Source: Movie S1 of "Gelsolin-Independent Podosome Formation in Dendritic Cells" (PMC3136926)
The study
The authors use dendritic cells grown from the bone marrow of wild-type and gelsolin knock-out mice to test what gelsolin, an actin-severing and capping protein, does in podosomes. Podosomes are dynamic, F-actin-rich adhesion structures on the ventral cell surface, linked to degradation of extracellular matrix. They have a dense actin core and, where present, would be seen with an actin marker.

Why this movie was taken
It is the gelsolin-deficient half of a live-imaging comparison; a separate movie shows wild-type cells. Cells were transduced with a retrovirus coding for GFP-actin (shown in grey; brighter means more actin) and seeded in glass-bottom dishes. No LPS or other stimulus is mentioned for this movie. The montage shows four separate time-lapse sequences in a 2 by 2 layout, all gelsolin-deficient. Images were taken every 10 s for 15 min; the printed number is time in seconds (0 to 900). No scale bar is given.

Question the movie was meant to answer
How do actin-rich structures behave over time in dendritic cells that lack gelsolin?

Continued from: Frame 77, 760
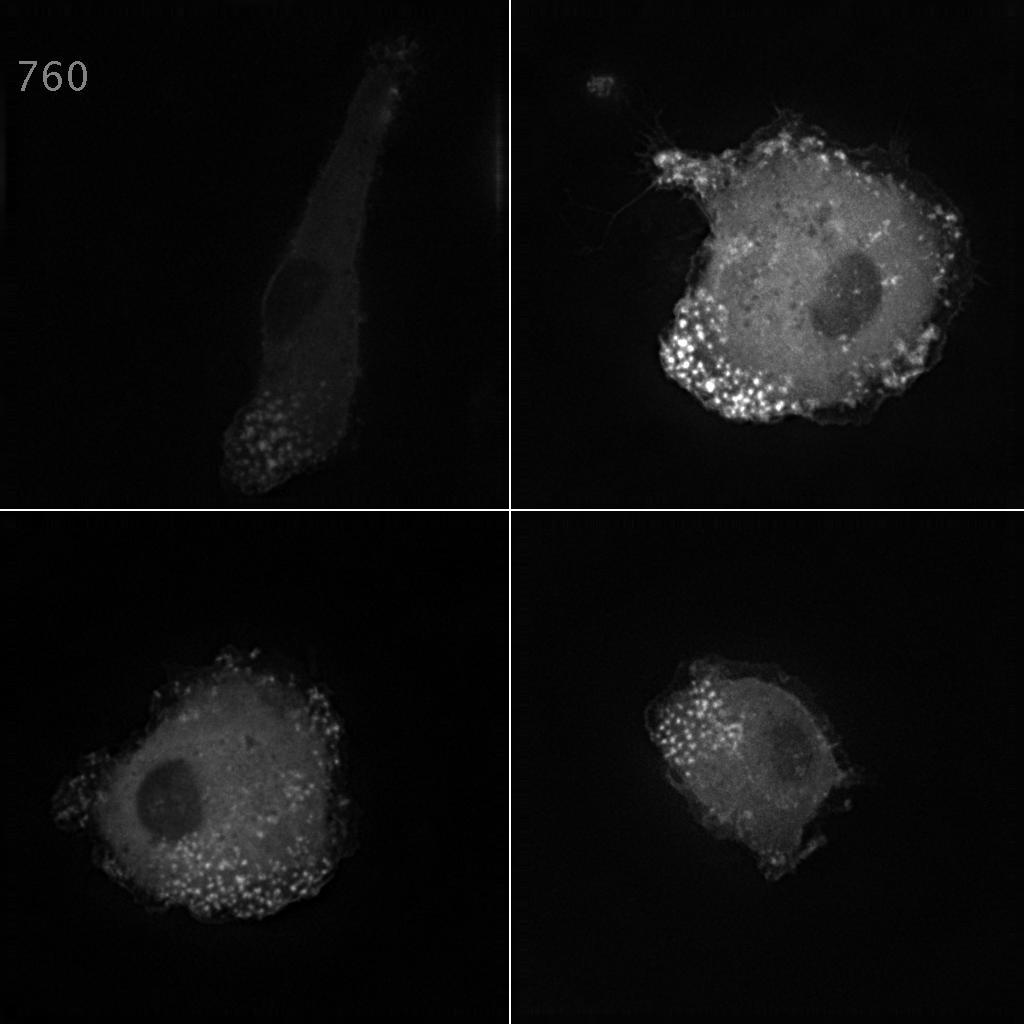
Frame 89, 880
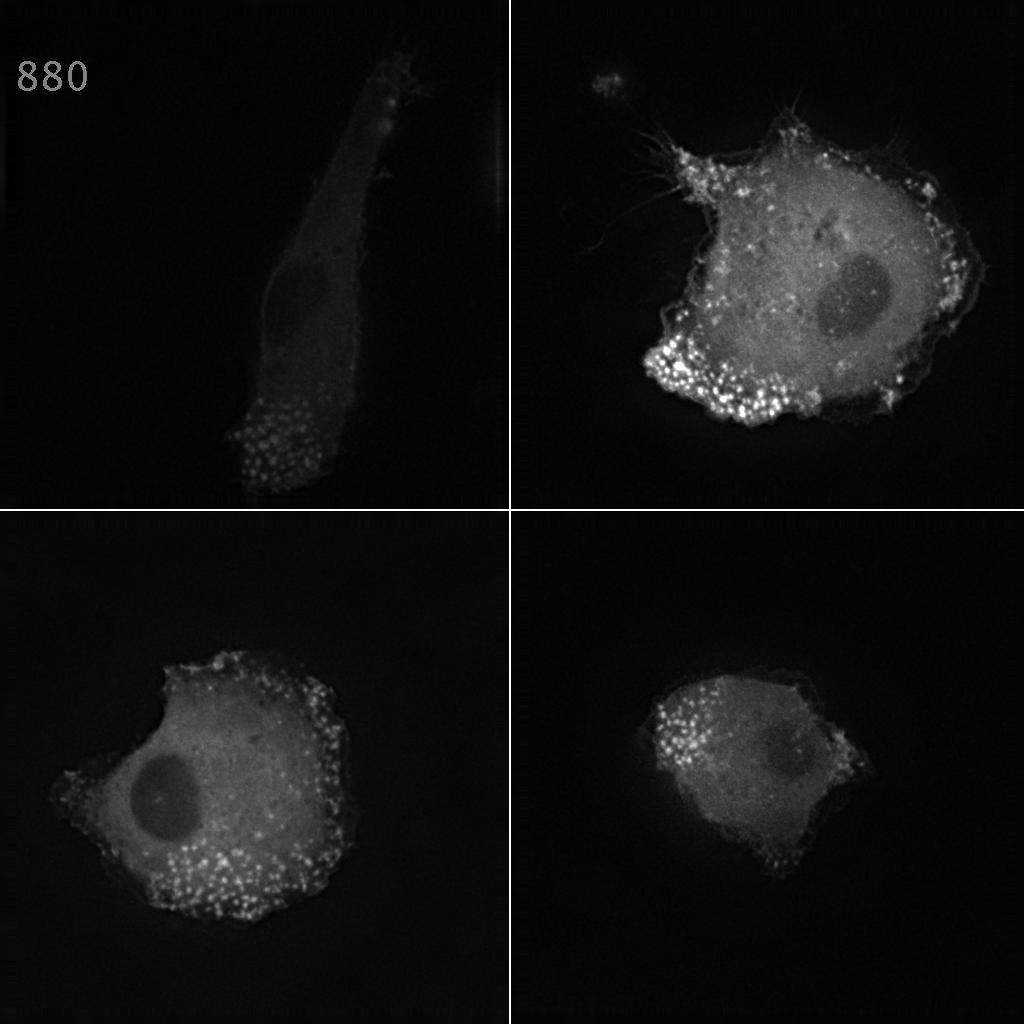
Gelsolin-deficient cells keep their main podosome groups to the end of this interval, but trim and rebuild them locally as their edges contract or spread. The large cell loses cores along the part of its flank group nearest the knob, while the rest pack densely into a corner that bulges slightly outward. Its neighbouring margin stays drawn in toward the knob, so the remaining adhesions may anchor contraction. On the opposite side, one ruffled actin mass breaks up by about 80 s as a thin lamella spreads nearby with actin dots behind its rim, either new podosomes or ruffle remnants.

The triangular cell pulls the edge beside its nucleus into a deep concavity, probably by myosin contraction. Its ventral cores persist and its marginal band fills back in, but the dots between them thin again. The small cell's nucleus-facing cores, recently re-formed, disappear between about 60 and 100 s, leaving about a third fewer cores; it then gathers ruffled actin at its opposite corner within the last 40 s. The elongated cell withdraws part of its rounded lobe yet retains well-spaced cores, so the advance I noted was not sustained.

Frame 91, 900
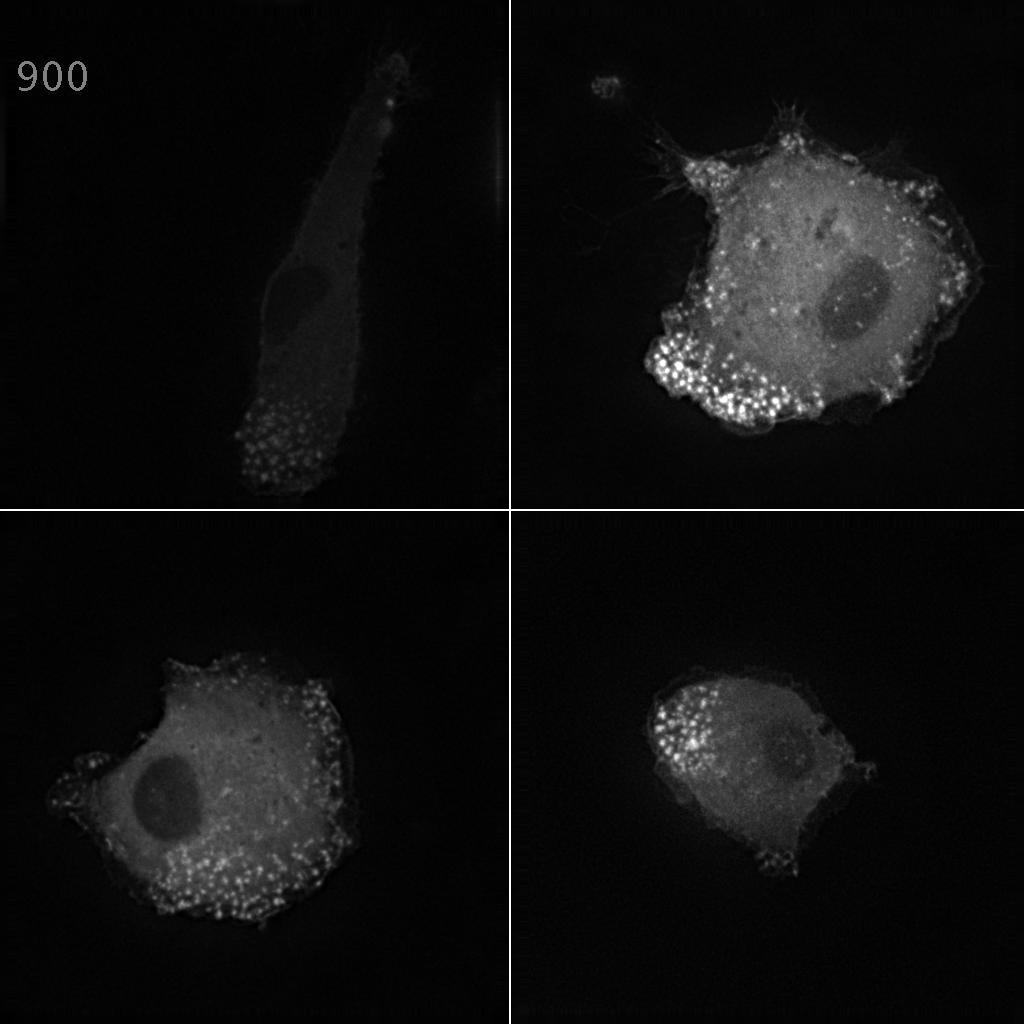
The gelsolin-deficient cells end the movie with their main podosome groups intact, while the actin around them is still being rebuilt within 10 to 20 s. The small cell brightens the cores in its cluster, suggesting net WASP-Arp2/3-driven assembly, though better focus could contribute. The ruffled actin it had gathered at the opposite corner shrinks to a small curled tip, so that gain was transient, and its lower end gathers actin into a small knob.

The large cell keeps its dense flank cores as a thin lamella emerges beyond them. Dots sharpen along the drawn-in margin toward the knob, possibly new podosomes, while the knob compacts and loses some of its fibres, probably by contraction and detachment. The triangular cell keeps both groups as its corner beside the nucleus curls into ruffled loops; the elongated cell's cluster holds.

Over 15 min, then, cores form, group and disappear without gelsolin. Whether their turnover rate or matrix degradation is normal requires wild-type comparison and separate assays.

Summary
Dendritic cells without gelsolin maintain podosome-like actin cores while steadily rebuilding them. In other work, WASP and Arp2/3 nucleate such cores within an integrin-linked adhesion ring; cofilin or CapG might cover for gelsolin here. All four cells contain discrete dots at 0 s, densely clustered in three of them. The triangular cell keeps its ventral group and marginal band throughout, although cores between them thin and return, and it spreads over roughly 30% more area by about 650 s. The elongated cell keeps cores in its broad end; they dim to about half by 400 s, partly recover, and end slightly farther out. The small cell's cluster is brightest near 60 s, declines, drops sharply between 240 and 270 s to about a fifth of that peak, stays weak until about 400 s, and rebuilds by 470 s into a bright group that is still present at 900 s. The large cell withdraws its branched extension by 60 s, then builds a flank group from about 280 s that resolves into bright, separate cores by about 410 s and lasts to the end; a second group beside the knob shrinks after 540 s.

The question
Actin-rich structures stay dynamic without gelsolin: podosome-like cores assemble, gather into groups and disappear, while ruffles turn over faster than the main groups. The movie answers this clearly at a qualitative level, but only partly for kinetics. The small cell's loss and rebuild (240, 270, 350 and 470 s) and the large cell's new flank group (160, 300, 410 and 900 s) are the best evidence; the triangular cell shows group persistence at 0 and 900 s. Within clusters, the actin pattern loses half its self-similarity in about 30 to 70 s here and about 30 to 50 s in the matching wild-type movie, so gelsolin loss does not produce a large, uniform slowing. With four cells each this cannot exclude a modest change, and crowding makes individual core lifetimes unreliable; by kymograph, cores in other dendritic cells average 196 s (PMC4179490). GFP-actin alone cannot confirm podosome identity, and matrix degradation requires a separate assay.

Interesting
First, the small cell rebuilds its cluster almost where it was lost, after about two minutes at low actin. In other dendritic cells β2 integrin persists while actin cores come and go, and about 17% of sites host a returning core (PMC4179490), so an integrin framework could hold the place here. The loss, the delay and the rebuild are clear; the framework is a guess in this cell. Diffuse actin stays high during the loss and falls during the rebuild, which argues against a focus artefact. Imaging GFP-actin with labelled β2 integrin would show whether it survives the depleted phase.

Second, the large cell's flank ruffles give way to dense cores, so ruffle actin or its nucleators might seed podosomes. I am moderately sure of the sequence, less of the cause. Photoactivatable actin could trace the material; acute Arp2/3 inhibition at the ruffle stage would test dependence on nucleation.

Third, a small, separate actin-containing body lies beyond the large cell's withdrawn extension. It shows bright spots at 30 to 50 s, blurs from about 60 to 520 s while the cell stays sharp, then returns as a dotted ring at 540 to 560 s and stays mottled to 900 s. It could be a shed fragment that lifts off, settles again and still remodels actin, but it is already separate at 0 s, so its origin is unknown and my confidence is low. Earlier imaging with membrane and vinculin markers, in z-stacks, would test this.

